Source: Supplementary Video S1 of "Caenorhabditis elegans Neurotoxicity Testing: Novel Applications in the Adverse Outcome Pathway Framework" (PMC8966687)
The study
A methods paper giving behavioural and morphological protocols for testing chemicals on the dopamine and acetylcholine systems of C. elegans, with the pesticide chlorpyrifos as the worked example. One protocol, the 1-nonanol assay, uses behaviour towards an odorant as an indirect readout of dopamine levels.

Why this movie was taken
It demonstrates how the 1-nonanol assay is done. Wild-type worms, age-synchronised from L1 and cultured for 48 h in liquid medium with OP50 bacteria, were exposed to 1% DMSO in M9 (no toxicant is mentioned) for 10 min on an NGM agar plate before recording began. A poking lash, dipped in 1-nonanol between worms, is held on the agar close to a worm's head; the protocol says to avoid touching the worm. Single transmitted-light view, no fluorescent marker; stated magnification 20X. No clock or scale bar is visible in the first and last frames, and the frame interval is not stated.

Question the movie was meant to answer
What, if anything, does each worm do when the 1-nonanol-dipped lash is placed near its head, and how long after placement?

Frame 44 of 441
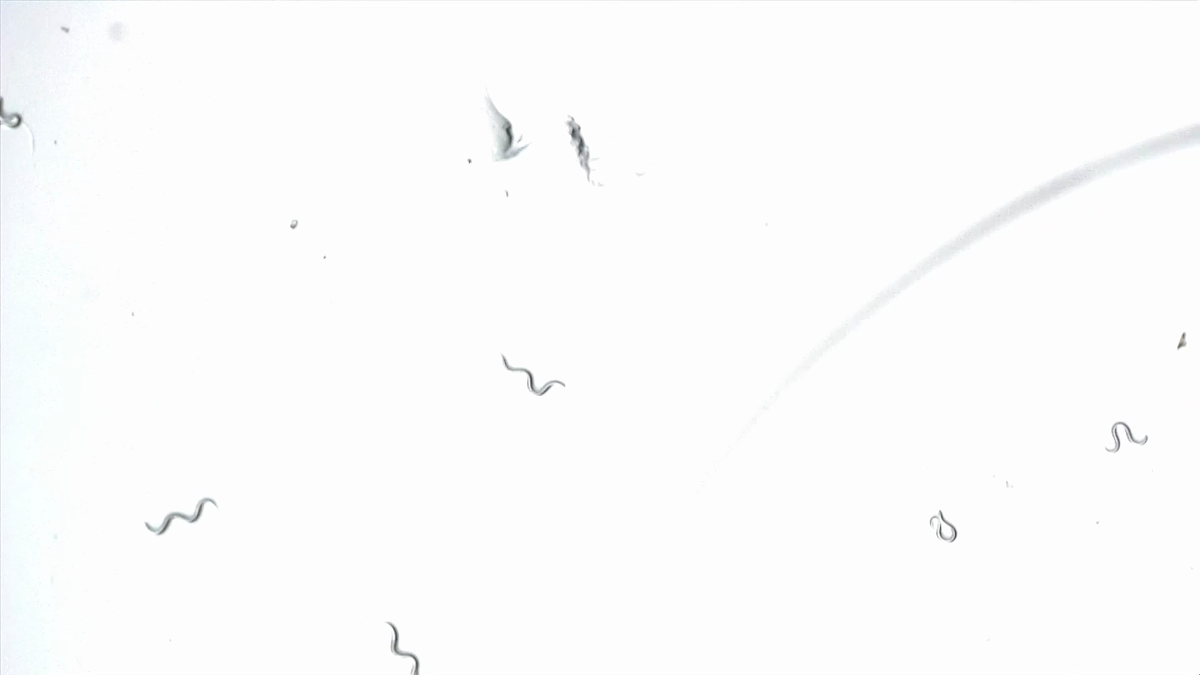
A wild-type *C. elegans* crawls by passing bends along its body: cholinergic motor neurons contract muscle on one side while GABAergic neurons relax the opposite side. In earlier work on repellent alcohols, mainly 1-octanol, ciliated nose neurons, chiefly ASH, detect the odorant and drive command interneurons such as AVA. These switch output from the forward (B-type) to the backward (A-type) motor neurons, so the worm reverses. Dopamine, made by only eight neurons in the hermaphrodite, can tune how readily this happens, so the delay before reversal serves as an indirect dopamine readout. It is not a specific one, since sensory, feeding-state or muscle changes could alter it too.

The worms here, exposed only to DMSO vehicle, appear to be in their unprompted state. Several hold the alternating bends of normal crawling, which argues against gross paralysis; one to the right is more deeply curved, and another is looped on itself, perhaps in a sharp turn. A single frame cannot show whether any is moving forward, reversing or pausing. The lash is over the plate, blurred and probably still above the agar, with its faint tip in open space between worms. No head is clearly being tested yet, so no response delay can be counted.

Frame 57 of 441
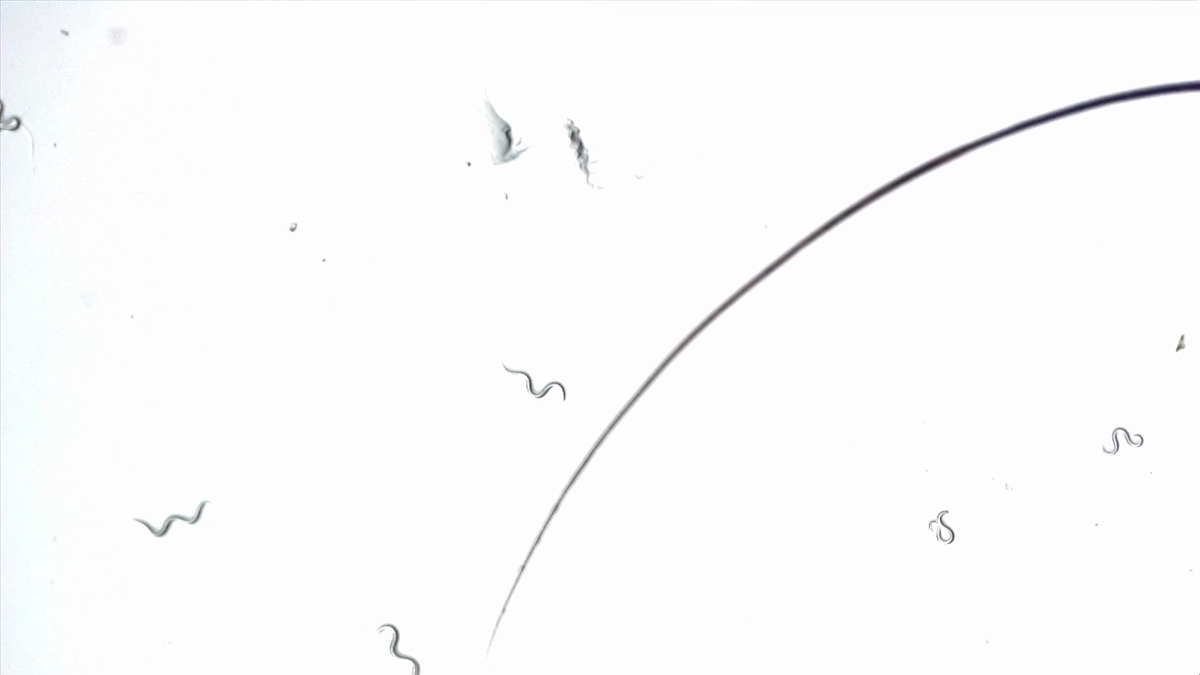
The worms keep crawling on their own rhythm, with no reversal that can be tied to the odorant. The worm farthest from the lash slides a small fraction of its length toward the left plate edge as its bends re-form, as expected when alternating muscle contraction pushes a body along agar. Because it is so far from the lash, this movement is probably spontaneous. The worm near the middle bends one end more deeply, the lowest worm hooks its upper end, and the coiled worm tightens without travelling. These are probably ordinary steering or head sweeps, though heads cannot be told from tails with confidence here.

The lash has come down toward the agar plane, its tip roughly a body length from the lowest worm and not clearly at any head. 1-Nonanol vapour may already be spreading, so weak early sensing by nose neurons cannot be excluded, but the response clock has no clear start yet.

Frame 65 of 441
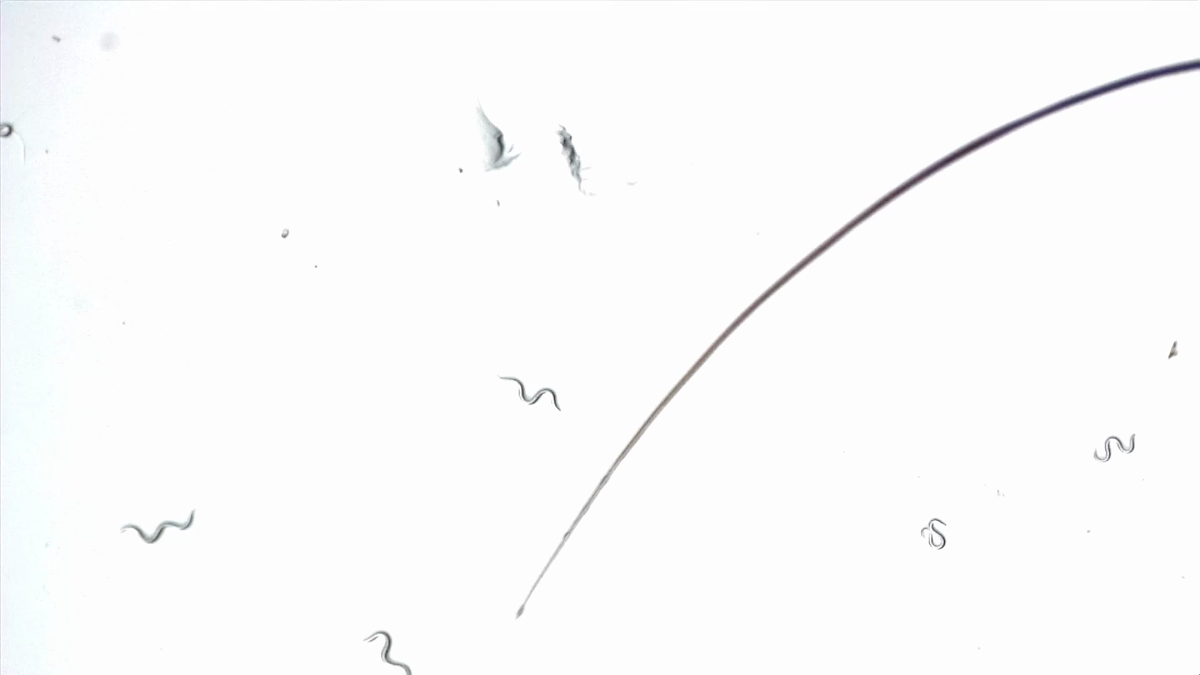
The worms continue spontaneous forward-type crawling and turning, and none backs away from the lash. Plate debris shifts along with every worm, so only movement beyond that shared drift is locomotion. By that measure the farthest worm still creeps toward the left plate edge. The middle worm advances slightly, its lower end straightening out of its hook. The lowest worm extends its hooked upper end leftward as the body follows. These small gains fit bends travelling along the body by alternating dorsal and ventral muscle contraction. The rightmost worm swings one end the opposite way, while the coiled worm stays put, probably in a prolonged turn or pause.

The lash tip withdraws from the lowest worm toward open agar, more than a body length from any worm. The lowest worm's leftward bend began while the tip was nearer, so weak odour-guided steering is possible, but ordinary head steering is likelier. No response delay can be timed yet.

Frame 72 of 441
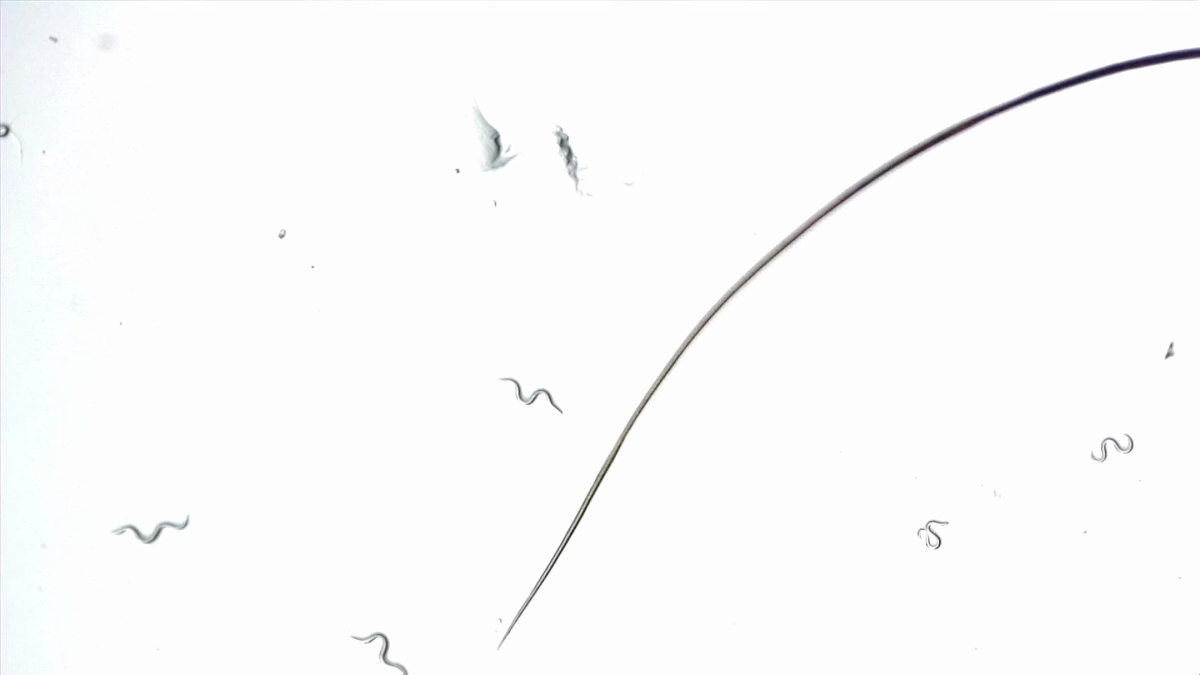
The worms go on crawling and turning on their own rhythm, and none reverses. After allowing for the shared plate drift, the farthest worm again gains a little ground leftward. The lowest worm also pushes its upper end further left with its body following, so that end is probably its head. Steady progress in one direction fits forward motor output with no switch to the backward circuit.

The middle worm edges the other way, its lower end leading toward the lash shaft. If that end is its head, it shows no visible avoidance yet, though the shaft is still most of a body length away. The coiled worm extends one end outward, favouring an ongoing turn or head sweep over a pause, while the rightmost worm deepens the bend at one end.

The lash lifts and comes down again slightly nearer the lowest worm, leaving a small drop on the agar. Beads were already visible along the shaft as it came down, so the shaft as well as the tip carries liquid, perhaps 1-nonanol. The tip lies behind the lowest worm's likely head, so this is still not a clear head test.

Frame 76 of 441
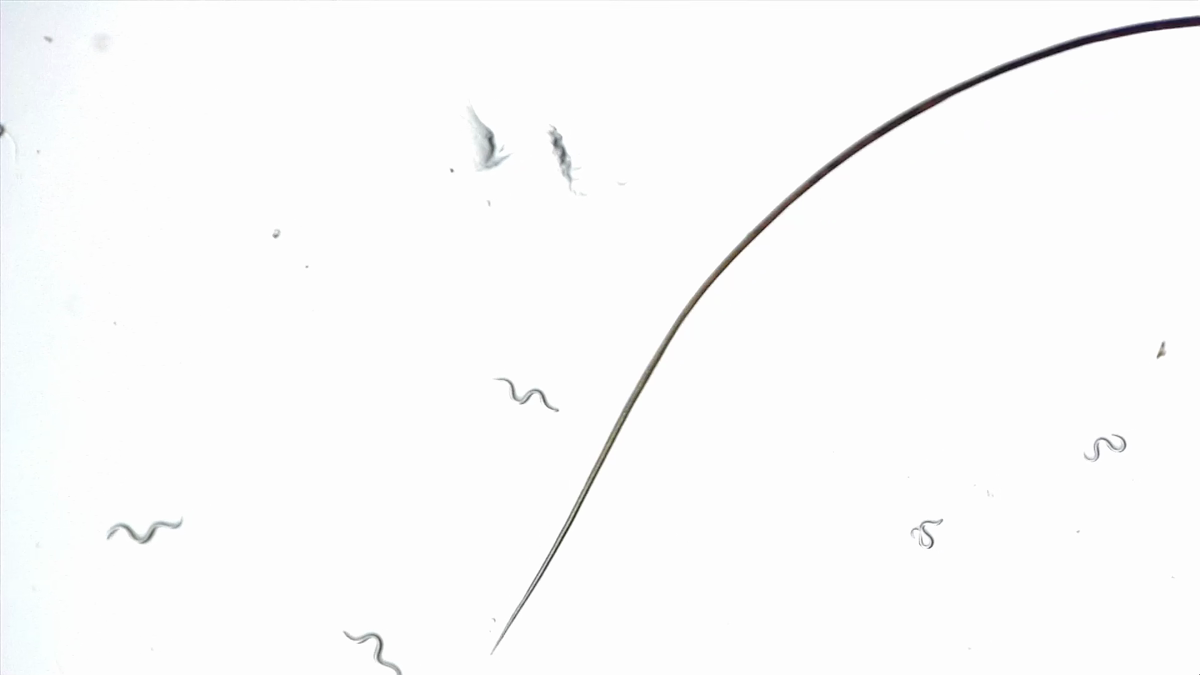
The worms barely change posture over these few frames. None reverses, and almost all of their apparent displacement is the drift they share with the plate debris. Beyond that drift, the farthest worm's leading end dips slightly and the lowest worm's likely head lifts a little, both consistent with small head swings driven by alternating dorsal and ventral neck muscle. The middle, coiled and rightmost worms essentially keep their bends, so the middle worm's approach to the lash shaft gains no real support here.

The lash shaft flexes while its tip stays almost fixed relative to the agar, so the tip is probably resting on the surface, about a body length from the lowest worm and not in front of its likely head. Any 1-nonanol reaching that worm's nose neurons has not visibly switched it to backward crawling. With so short an interval and no proper head presentation, this is not evidence of insensitivity, and no delay can be timed.

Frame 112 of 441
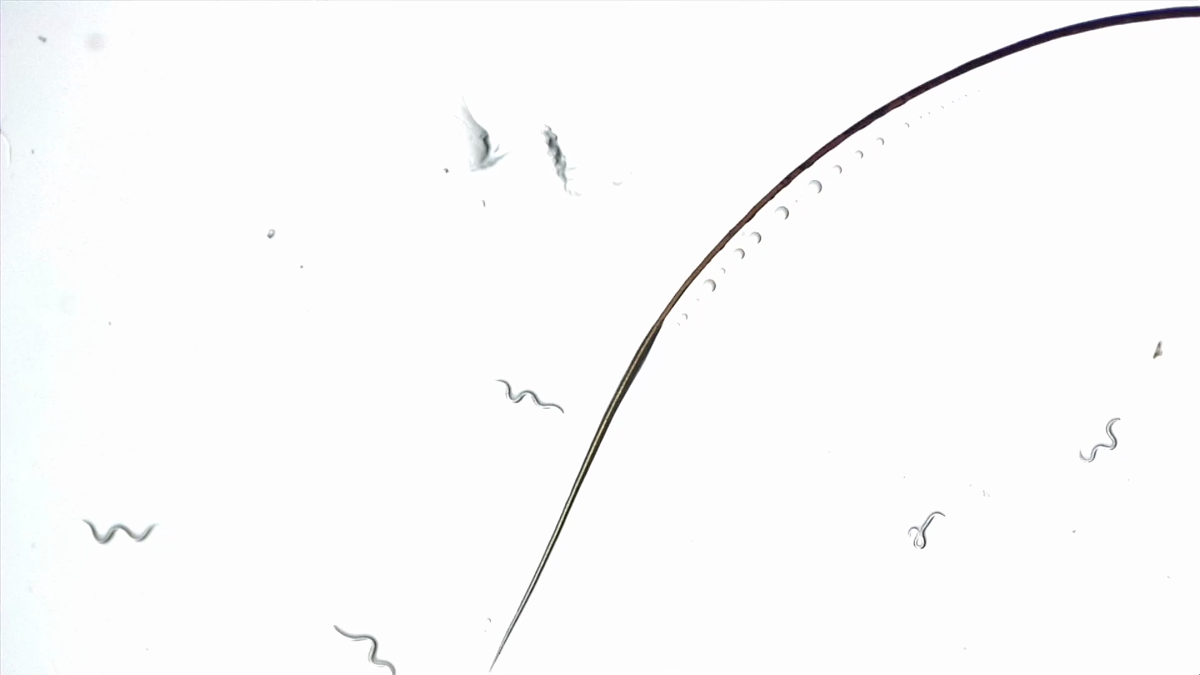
The worms keep crawling and turning without a visible reversal, even though the odour source has probably widened. The shaft pulls back from a row of beads that stay fixed on the agar, so it was wet and touching the surface. If they are 1-nonanol rather than water, the vapour comes from a line of sources and not only the tip.

The middle worm matters most: beyond plate drift, its lower end edges toward the wet shaft, now roughly half a body length away, and the body follows through bends that hardly move on the agar. That end also swings through small arcs while the other tapers to a thread, so it is probably the head, and the worm has been crawling forward. Its progress fades over the later part of this interval, which could be an ordinary pause or early sensing; no backward motor output has appeared.

The farthest worm gains about a quarter of its body length leftward, and the lowest worm creeps on head-first. The rightmost worm opens its hooked end and the coiled worm extends one end further, so both are still turning or sweeping. No response delay can be timed.

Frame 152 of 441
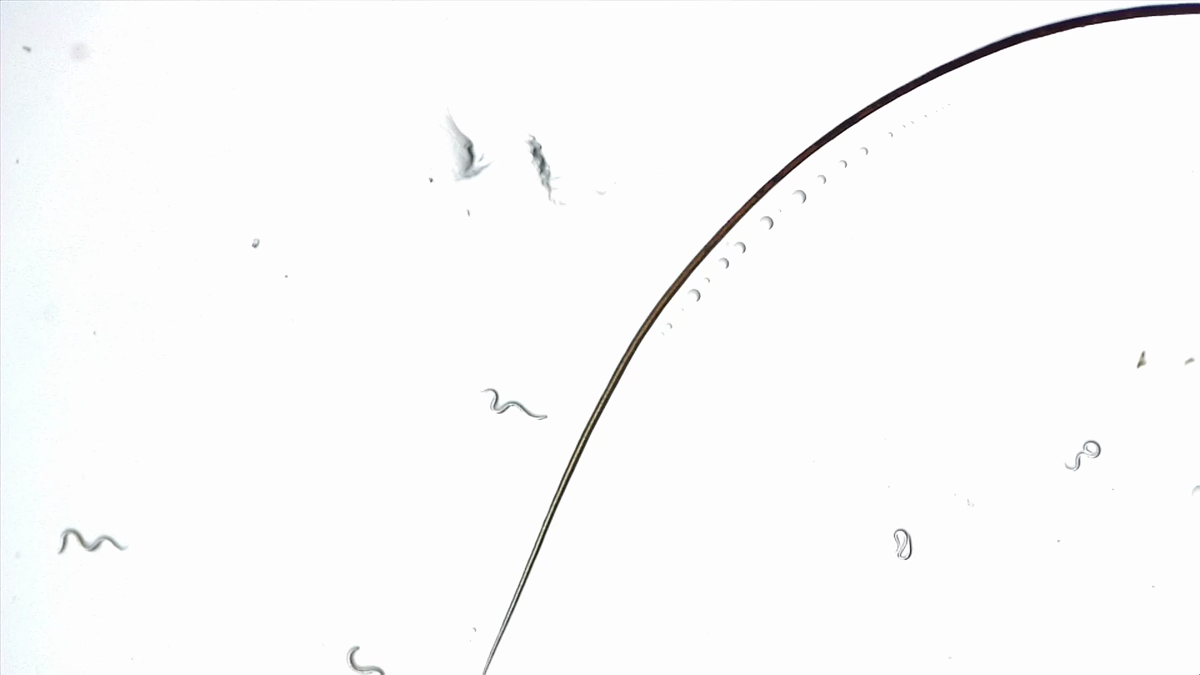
The lowest worm gives the first candidate for a switch from forward to backward motor output. Its upper end, the likely head, withdraws roughly a third of a body length: the bend nearest that end unrolls along its own track while the bend behind it stays almost fixed on the agar, as expected of a reversal. The end then curls over toward the lash side. The lash tip lies well over a body length away and behind this worm, so this is a poor match for head-evoked avoidance and is probably spontaneous.

The middle worm has stopped travelling. Its rear bends keep their places on the agar while only the end nearest the shaft, the probable head, swings through small arcs about half a body length from the wet shaft. Forward drive is off but neck muscle is active; this could be early sensing or an ordinary pause.

The two right-hand worms fold tightly: one closes an end into a ring and the other becomes a closed loop, possibly omega-like turns. The farthest worm keeps advancing. No clear head presentation has occurred, so no delay can be timed.

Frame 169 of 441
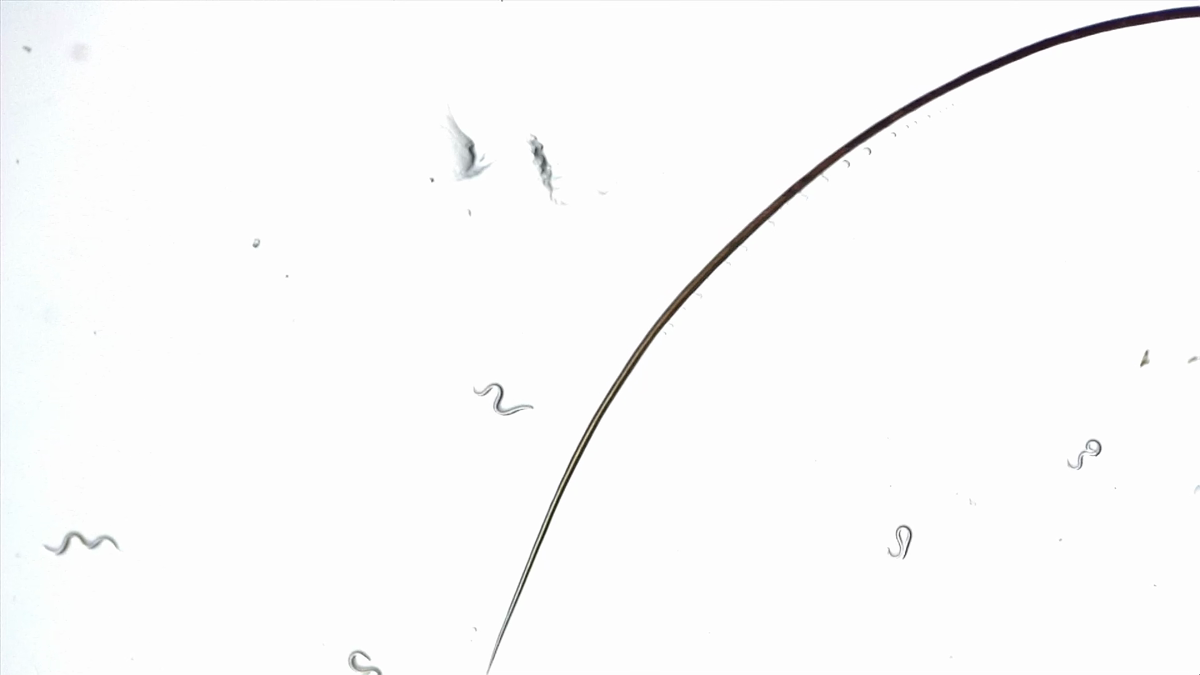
The middle worm reverses its direction of travel, making it the best candidate avoidance response so far. Having crawled toward the wet shaft with its lower end leading and then stalled there, it now slides the opposite way: the lower end draws back, and the fine upper end leads and forms a new bend while the bend behind it stays almost fixed on the agar. Because the lower end led and swept about earlier, it is probably the head, so A-type motor neurons are probably now driving waves from tail to head. If head and tail are swapped, a backing worm has instead turned to forward crawling. The plate is nearly still and the lash has not lifted, so neither triggers this. The head was about half a body length from the shaft; a spontaneous reversal is possible and no delay can be timed.

The lowest worm curls its likely head end further round, resembling the deep turn that in other work often follows a reversal. The closed-loop worm opens one end, the rightmost worm stays ringed, and the farthest worm keeps advancing leftward.

The shaft sweeps back over many of the beads, supporting liquid that it reabsorbs or smears, but not identifying it as 1-nonanol.

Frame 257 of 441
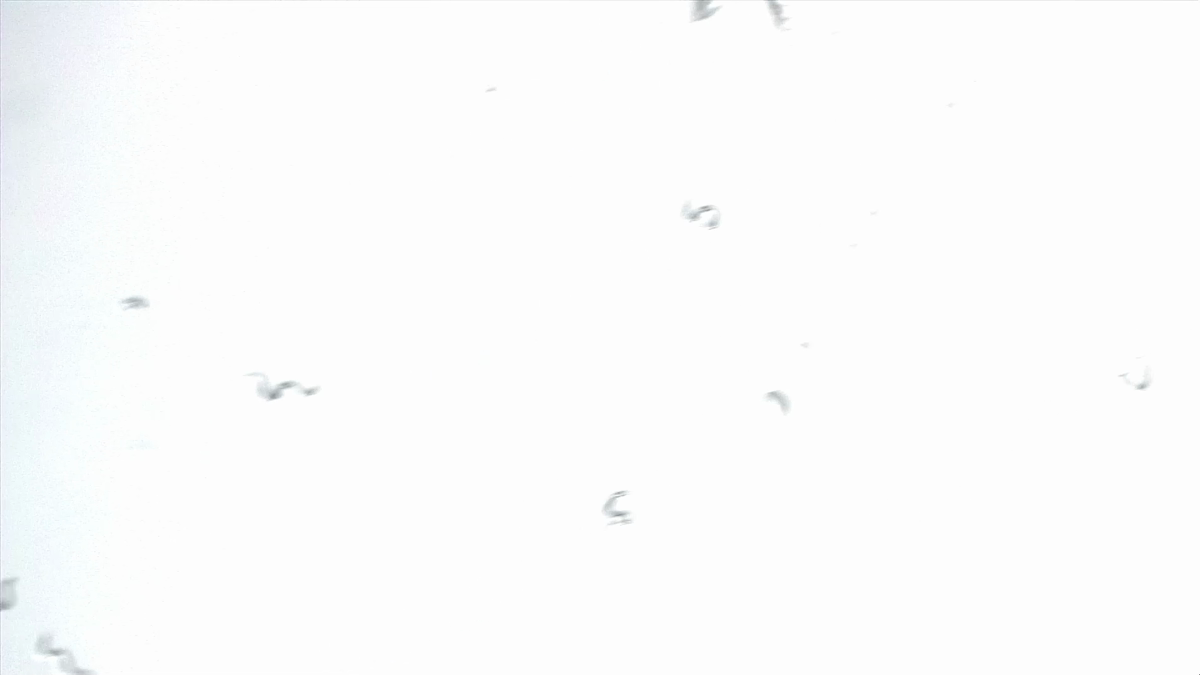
The middle worm keeps backing away after the lash lifts, so its reversal is sustained. Matched to fixed debris, it has travelled roughly two-thirds of a body length from where the shaft lay, always with its fine upper end leading and new bends forming at that end. This is opposite to its earlier approach, so travel away this long is better read as a long reversal than as forward crawling, although that still depends on which end is the head.

The lash leaves a chain of drops along its old contact line, ending in one large drop that now shows as a smooth crescent. If these are 1-nonanol, vapour could prolong the worm's backward drive. Late in the interval the plate is carried to a new area, so vibration becomes a second possible cause of anything that follows.

The farthest worm gains a little under half its length leftward, consistent with sustained forward motor drive. The lowest worm swings its likely head right round to the other side while staying near its place, as in a sharp turn. The looped worm keeps one end ringed and extends the other until motion blur hides its posture. More worms come into view near the plate edge, potential subjects for the next presentation.

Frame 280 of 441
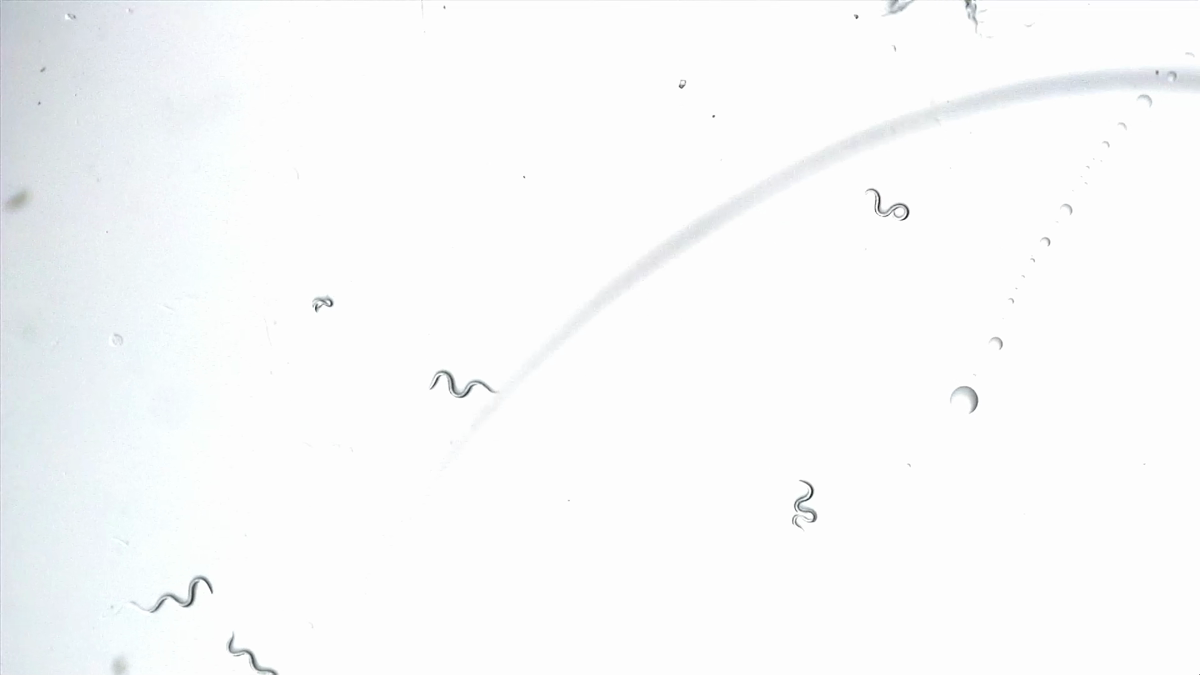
The worms mostly hold their place on the agar, with no visible switch to backward crawling. The large common shift is the plate being moved; measured against the residual drops, each worm still in view travels only a small fraction of its length.

Places on the agar show that these are largely the same animals. The long, wavy worm nearest the returning lash is the farthest worm of the earlier views, still creeping in the direction it has held throughout. That steady travel makes its leading end very probably the head and its finely tapered end the tail. The lash appears only at the end of the interval and is blurred, probably above the agar, so its odour has had no visible time to act. Its shaft crosses near the tail, so this is an approach rather than a head test.

The worm between lash and drops is the middle worm that backed away earlier. It now holds its probable head curled into a ring. In other work a tight turn often follows a reversal, so this may complete its escape, although the plate was also moved in between. The sharp bead row and large drop strengthen the liquid-residue reading, so background 1-nonanol remains possible.

